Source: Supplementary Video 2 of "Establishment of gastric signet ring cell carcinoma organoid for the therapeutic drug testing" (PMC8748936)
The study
The authors take tumour tissue from patients having gastric cancer surgery, embed the tumour cells in Matrigel as 3D organoid cultures, and compare signet ring cell carcinoma (SRCC) with non-SRCC samples in appearance, genome, histology and drug response.

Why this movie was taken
It is part of the basic description of the cultures, and is the non-SRCC counterpart of a similar movie of an SRCC line. It shows line G04, from a 70-year-old woman with a poorly differentiated, mixed-type (Lauren) adenocarcinoma of the gastric cardia. No drug treatment is mentioned for this movie. It is a single greyscale panel of what appears to be label-free transmitted light, with no fluorescent marker; the exact imaging mode and the age of the culture at time zero are not given in the text available. One frame every 3 h; the printed clock (bottom right) runs from 0 to 2 d 21 h. Scale bar 200 µm; the printed field is 0.88 x 0.65 mm.

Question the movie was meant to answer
What happens to the size, shape and appearance of individual G04 organoids over about three days in culture?

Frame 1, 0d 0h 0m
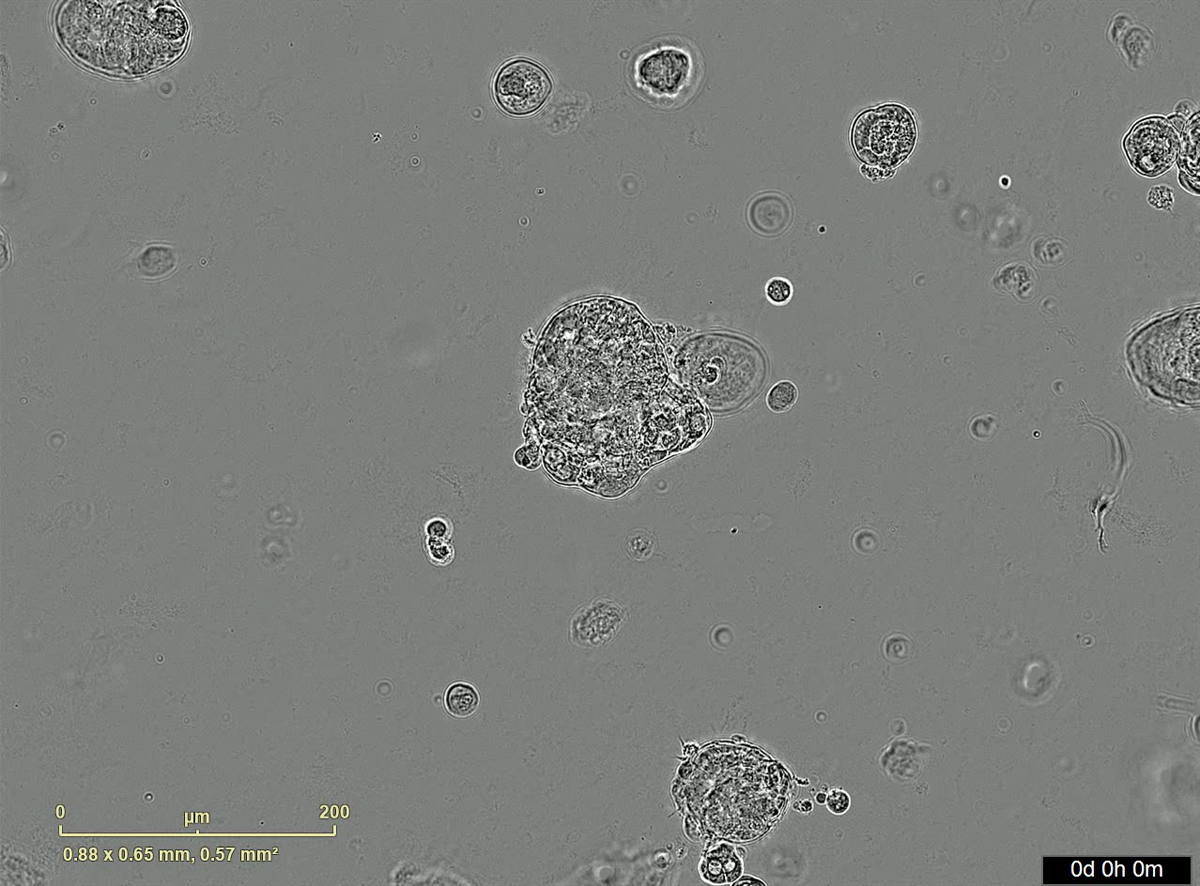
G04 tumour cells from a poorly differentiated gastric adenocarcinoma are growing as separate colonies suspended in Matrigel, a laminin- and collagen IV-rich gel that stands in for basement membrane. In such cultures, single cells or small clusters that survive embedding divide, stay attached through cell-cell junctions and build either solid masses or hollow cysts, depending on how well they polarise and secrete fluid into a lumen. Growth reflects division set against death and shedding, so three days without reported drug treatment should reveal this line's own balance and architecture.

The culture already spans many stages, from roundish bodies about 20 µm across, probably single cells or very small clusters, to a central organoid about 140 µm long. That organoid looks solid: its interior is densely granular with no clear lumen, and rounded cells bulge from its lower flank, suggesting loosely organised or locally expanding epithelium. Its smooth-edged neighbour, partly out of focus, looks more cyst-like, with a small inclusion that could be shed cells. The organoid near the lower edge has fine spikes at its rim, possibly protrusions into the matrix or attached debris. Dim, ragged bodies nearby may be dying cells or simply lie at other depths. One frame cannot show which colonies are growing.

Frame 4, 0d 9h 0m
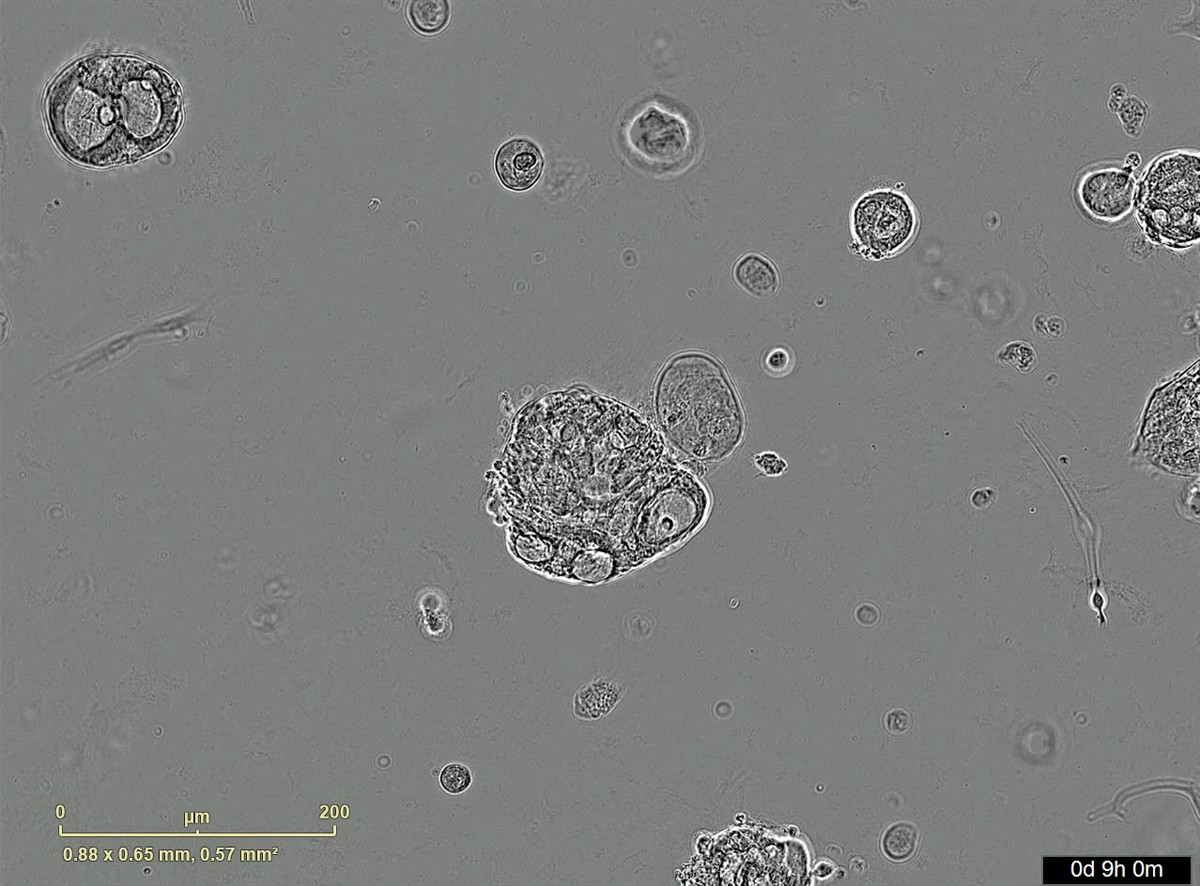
G04 tumour epithelium is hollowing out: the bulge on the central organoid's lower flank opens from a small ring-like space at 3 h to an oval cavity roughly 45 µm long by 9 h, with a rounded body inside that may be a shed cell. Smaller cavities appear along the same edge, so my "solid" reading now holds at most for the granular remainder. Polarised cells probably pump ions and water into these spaces, although vacuole fusion or death of inner cells could contribute. The bulging contour smooths as the organoid broadens modestly, suggesting cohesive remodelling. Another organoid now shows two clear chambers divided by a septum but is hardly wider, so its change is mainly internal, with some help from focus.

Outside the organoids, two cells stretch into spindles over 100 µm long, probably tumour-derived fibroblasts or mesenchymal-like tumour cells. A small cell beside the cyst spreads a pointed process, rounds up again, then shrinks and turns ragged, probably dying.

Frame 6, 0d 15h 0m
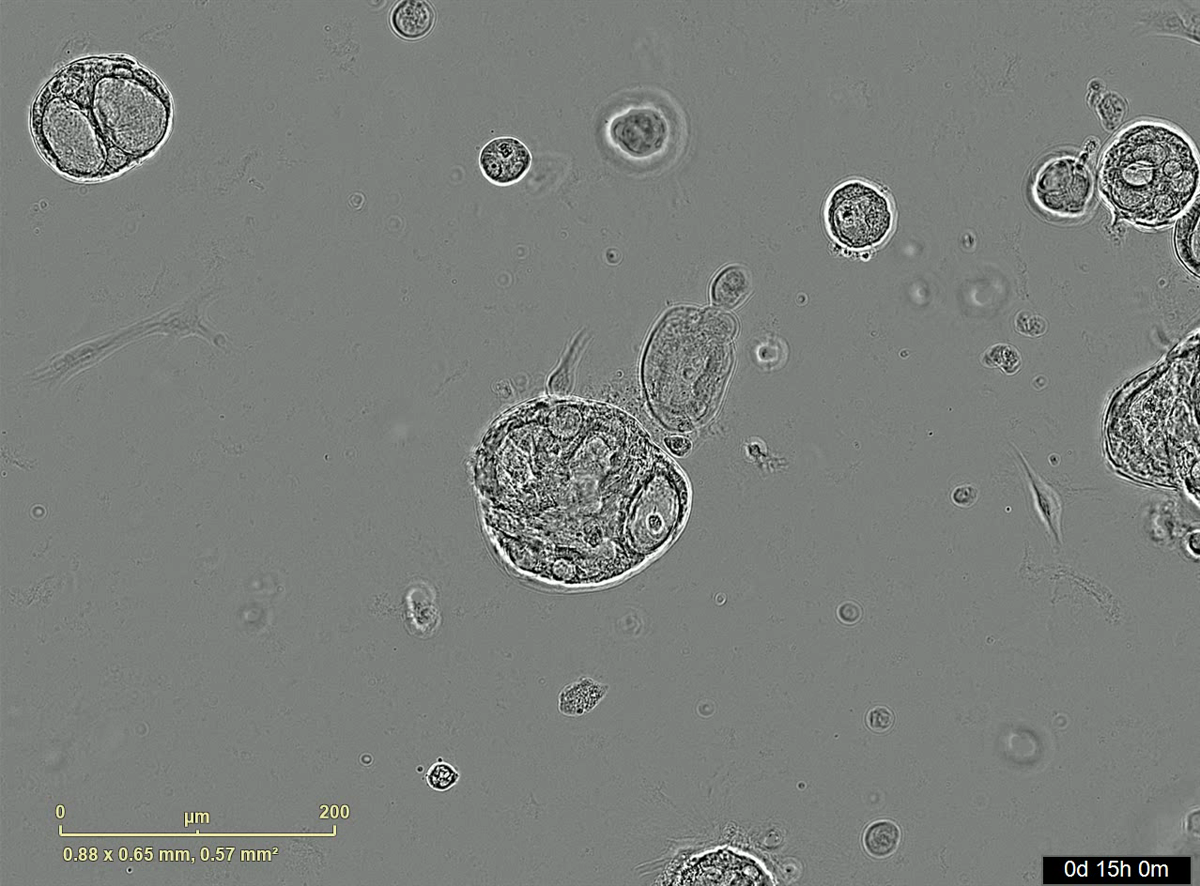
G04 epithelium keeps enlarging its lumens and smoothing its outer surface faster than it gains size. In the two-chambered organoid both cavities swell and the septum thins, while the outer diameter rises only slightly, which fits fluid pressure pushing cells into a thin wall better than division alone. The central organoid stays about 160 µm wide but loses its lobed outline and ragged flank for a continuous smooth rim, probably through cortical tension and tightening junctions. Its main cavity persists with the inner body, whereas the smaller lower ones are less distinct, partly through focus.

The neighbouring cyst elongates, shifts roughly 25 µm away from the central organoid and meets a small, apparently two-celled cluster; they touch, but no fusion is visible. A tapered cell appears on the central organoid's upper surface by 12 h and lengthens to about 50 µm; whether it is leaving or attaching is unclear. One free spindle cell shortens and broadens, apparently retracting its tail as it migrates. The ragged cell beside the cyst breaks into fragments, supporting death.

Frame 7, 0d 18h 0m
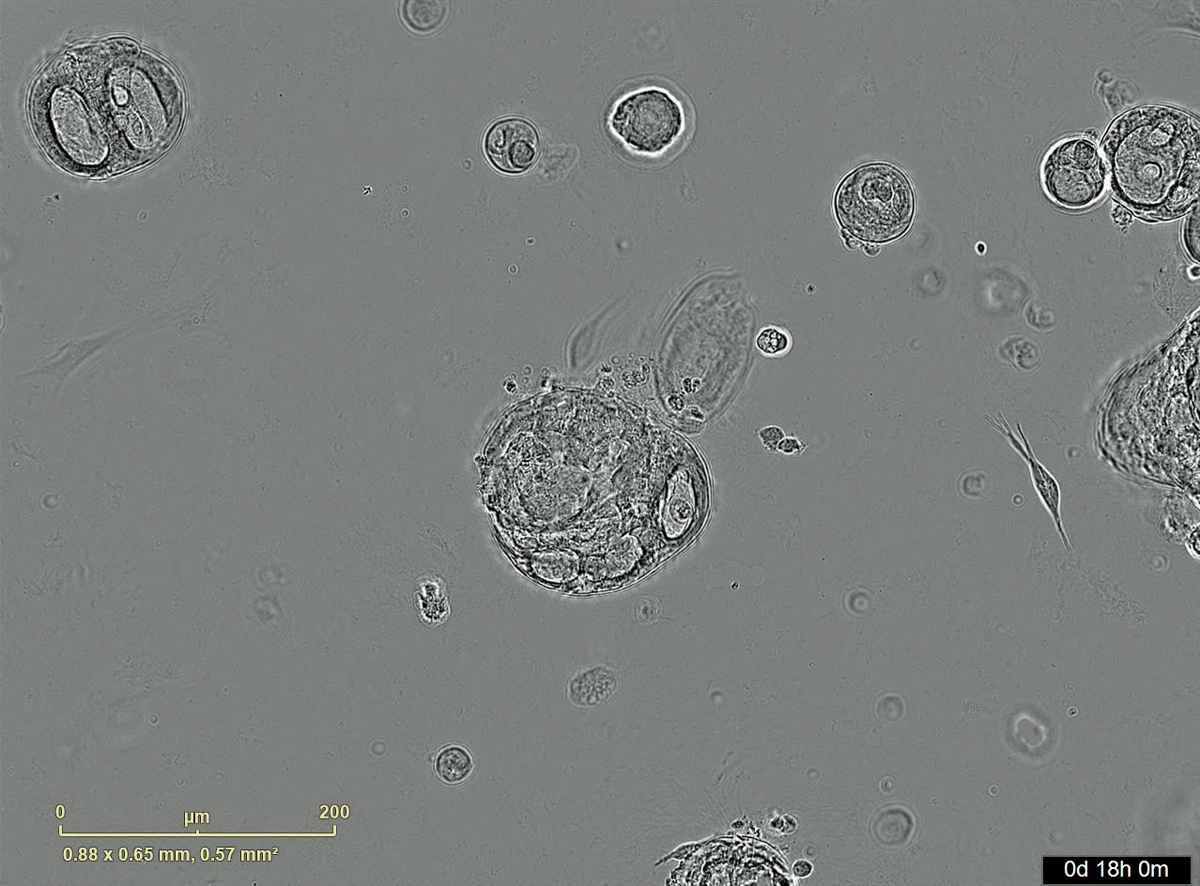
G04 colonies of quite different sizes now show inner compartments, so hollowing is not confined to the large organoids. The roughly 50 µm sphere beyond the cyst widens to about 57 µm and reveals a ring-like space around an inner body, while a smaller sphere resolves into rounded compartments. Fluid secretion is likely, but a changed focal plane also makes interiors clearer.

The two-chambered organoid broadens from about 103 to 116 µm, yet its cavities look narrower, with thicker walls and bodies inside one. This weakens my pressure-driven wall-thinning reading; partial emptying, wall growth or a different optical section could explain it. The central organoid grows slightly, and its lower cavities are distinct again, so their earlier fading was probably focus.

The cyst now reaches where the small cluster sat, and no separate cluster is visible. Fusion is possible, but blur prevents confirmation. The tapered cell appears displaced from the central organoid's surface, favouring departure, while the right-hand spindle cell re-extends with a forked end, consistent with protrusion during migration.

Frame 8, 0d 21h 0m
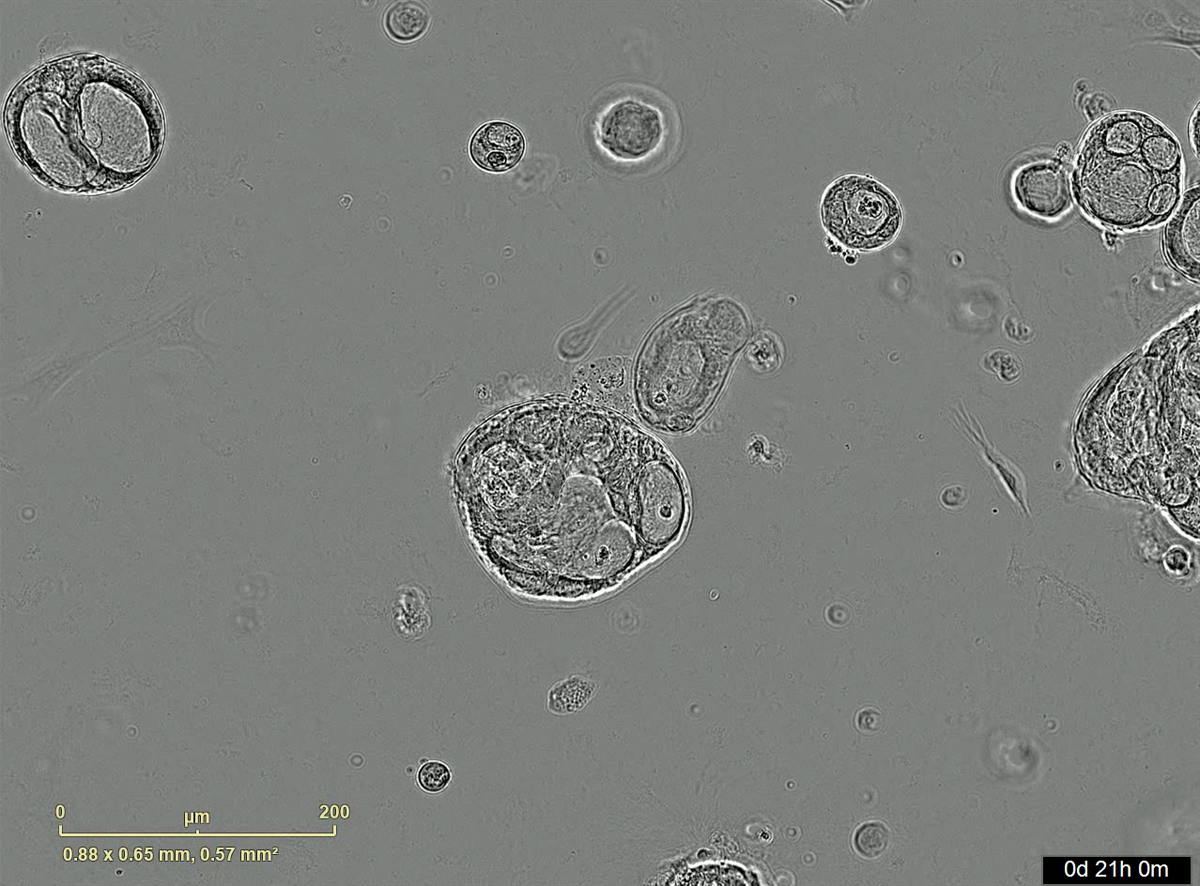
G04 epithelium is reorganising its lumens while outer size barely changes. In the central organoid, still about 170 µm wide, a broad clear compartment now occupies the lower middle where small marginal cavities lay, and the flank cavity with its inner body is larger. Neighbouring lumens have probably merged as the partitions between them opened, but a different optical section could contribute. The roughly 57 µm sphere shows a wider lumen around a granular clump, probably shed or dying cells. An organoid near the edge reveals three round chambers beside a larger one, a multilumen pattern.

The two-chambered organoid shows wide cavities and thin walls again, so the thickening I reported at 18 h was probably mostly optical. A rounded lobe at the cyst's far end, continuous with its outline, supports fusion without proving it.

The spindle cell has moved about 20 µm relative to its neighbours toward its forked end, identifying that end as the front. The tapered cell has lengthened and is now clearly separate from the central organoid.

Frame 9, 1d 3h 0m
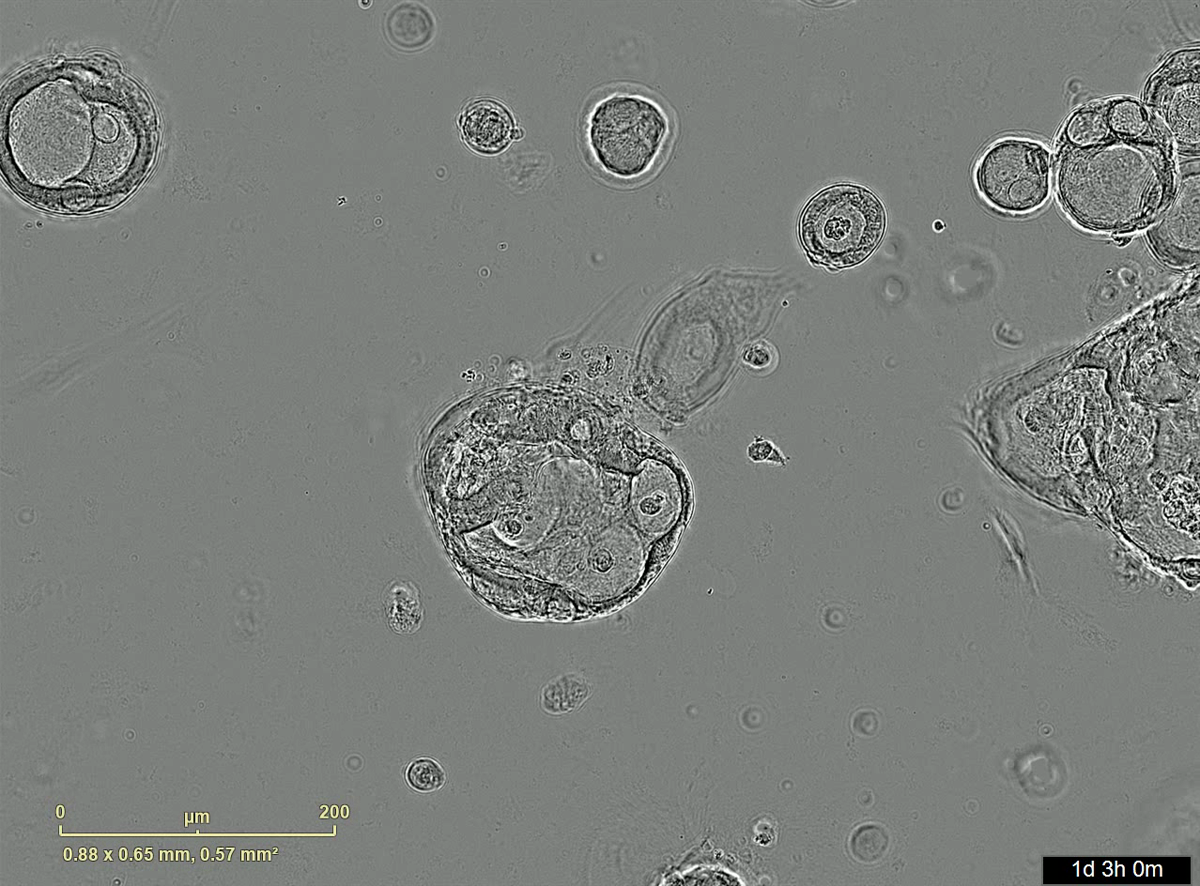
G04 organoids now gain outer size as well as lumen volume. The central organoid widens from about 172 to 197 µm and lengthens similarly, while its rounded chambers spread through most of the middle, three holding a compact body, probably shed cells. Such growth in 6 h fits fluid filling plus wall stretching better than division alone, although the optical section may contribute. The multilumen edge organoid now has one large chamber and two small ones, supporting lumen merging, and its small neighbour has cleared into compartments. The two-chambered organoid becomes rounder, with unequal chambers; partition remodelling or rotation could explain this.

Not all epithelium rounds up. The large edge organoid advances a tapered end about 65 µm, with fine streaks at its tip, and the cyst's far lobe sharpens into a point. Both suggest collective protrusion or traction on the gel, though the cyst is blurred.

The right-hand spindle cell now lies about 65 µm back from its forked end, so that was not a lasting front; reversal or displacement by the advancing organoid is possible.

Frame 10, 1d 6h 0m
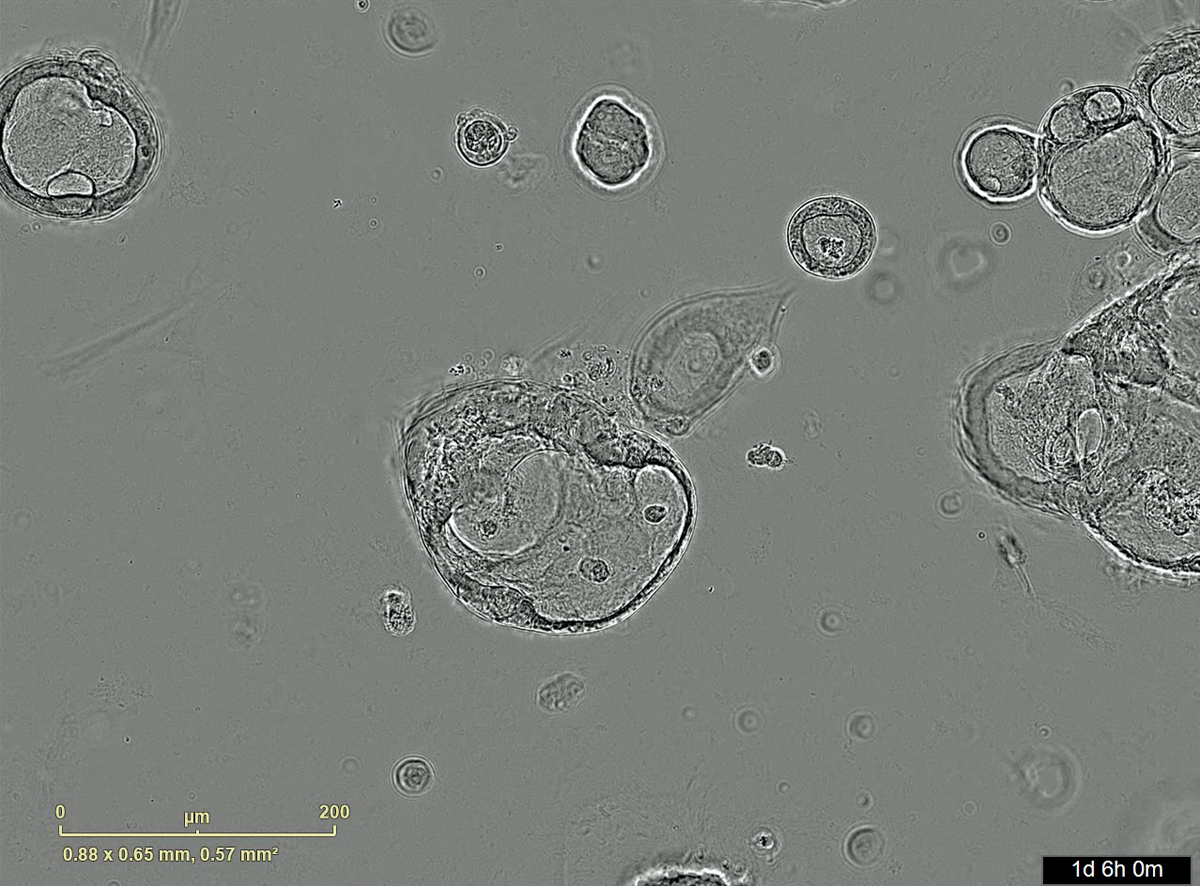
G04 organoids are converting several small lumens into single shared ones. The two-chambered organoid has lost most of its septum within 3 h: one cavity remains, with a short inward spur and a small dome, while its outer height hardly changes. Partition cells probably separated or retracted into the wall under tension, although a different optical section could hide a remnant. In the central organoid, the flank and lower chambers now share a space, with the compact bodies still inside. It widens from about 197 to 214 µm, and its lower flank thins while the opposite wall stays thick and granular, so stretching is uneven. The smaller sphere shows an even wall around a wider lumen holding a debris clump.

The large edge organoid's tapered end has become a blunt, smooth lobe around a clear space, about 16 µm farther out. This favours lumen expansion over the collective protrusion I suggested there, although the cyst keeps its point. The right-hand spindle cell has contracted into a compact body with a thin tail, probably through retraction.

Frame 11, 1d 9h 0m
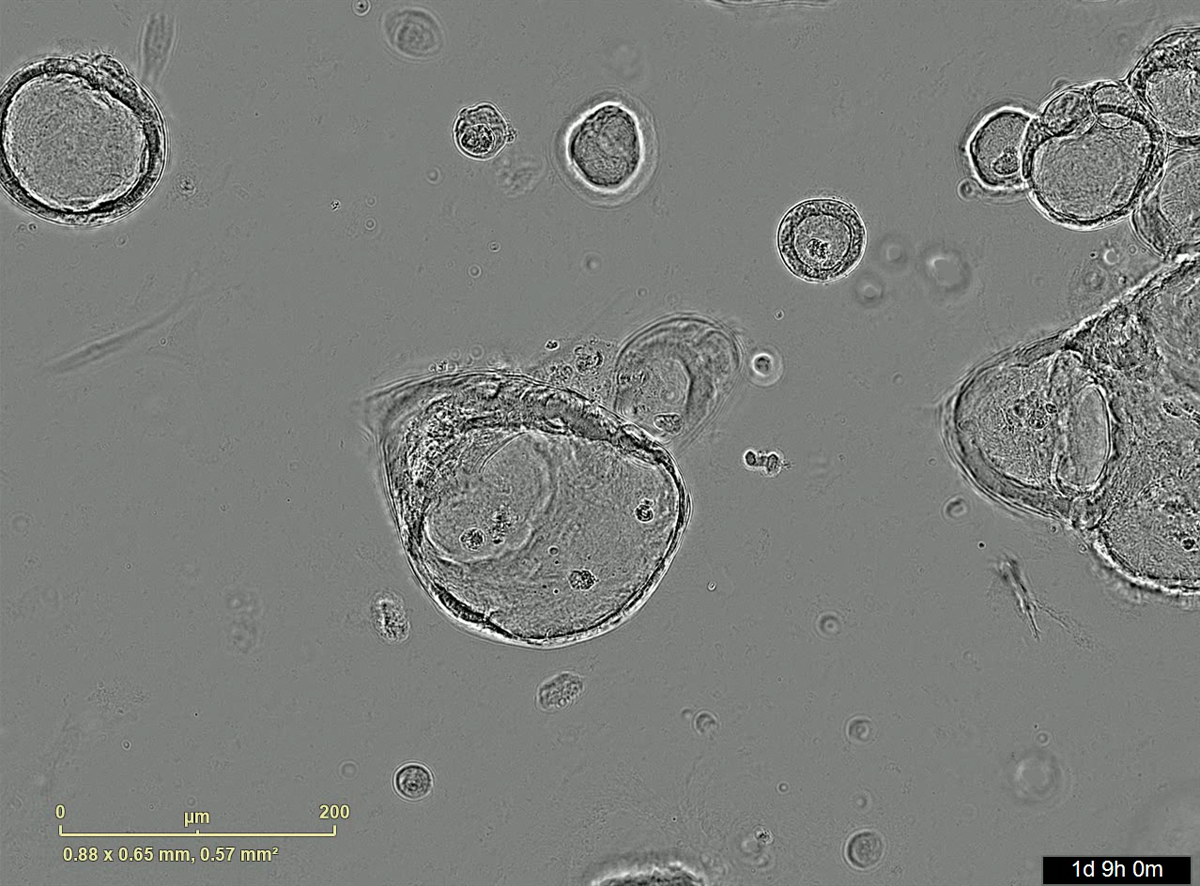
G04 epithelium is stretching around a shared lumen in the central organoid, which widens from about 214 to 226 µm and grows about 20 µm in the other direction. The thick cell mounds along its upper right and lower left flatten into a thinner wall, consistent with fluid pressure spreading existing cells, though division may add area. A curved internal edge persists, so chamber merging may be incomplete. The compact bodies remain in the lumen, not reabsorbed into the wall.

The formerly two-chambered organoid has lost its spur and dome and now has one smooth cavity, supporting true septum loss.

Its outward points are transient: the cyst withdraws its tip by roughly 45 µm and rounds up, leaving behind the small round cell that bordered it, while the central organoid forms a new tapered corner on its upper left. Such reversals suggest cycles of traction and release on the gel, so the cyst's point was not sustained invasion. The right-hand spindle cell re-extends branched processes, so its contraction was not death.

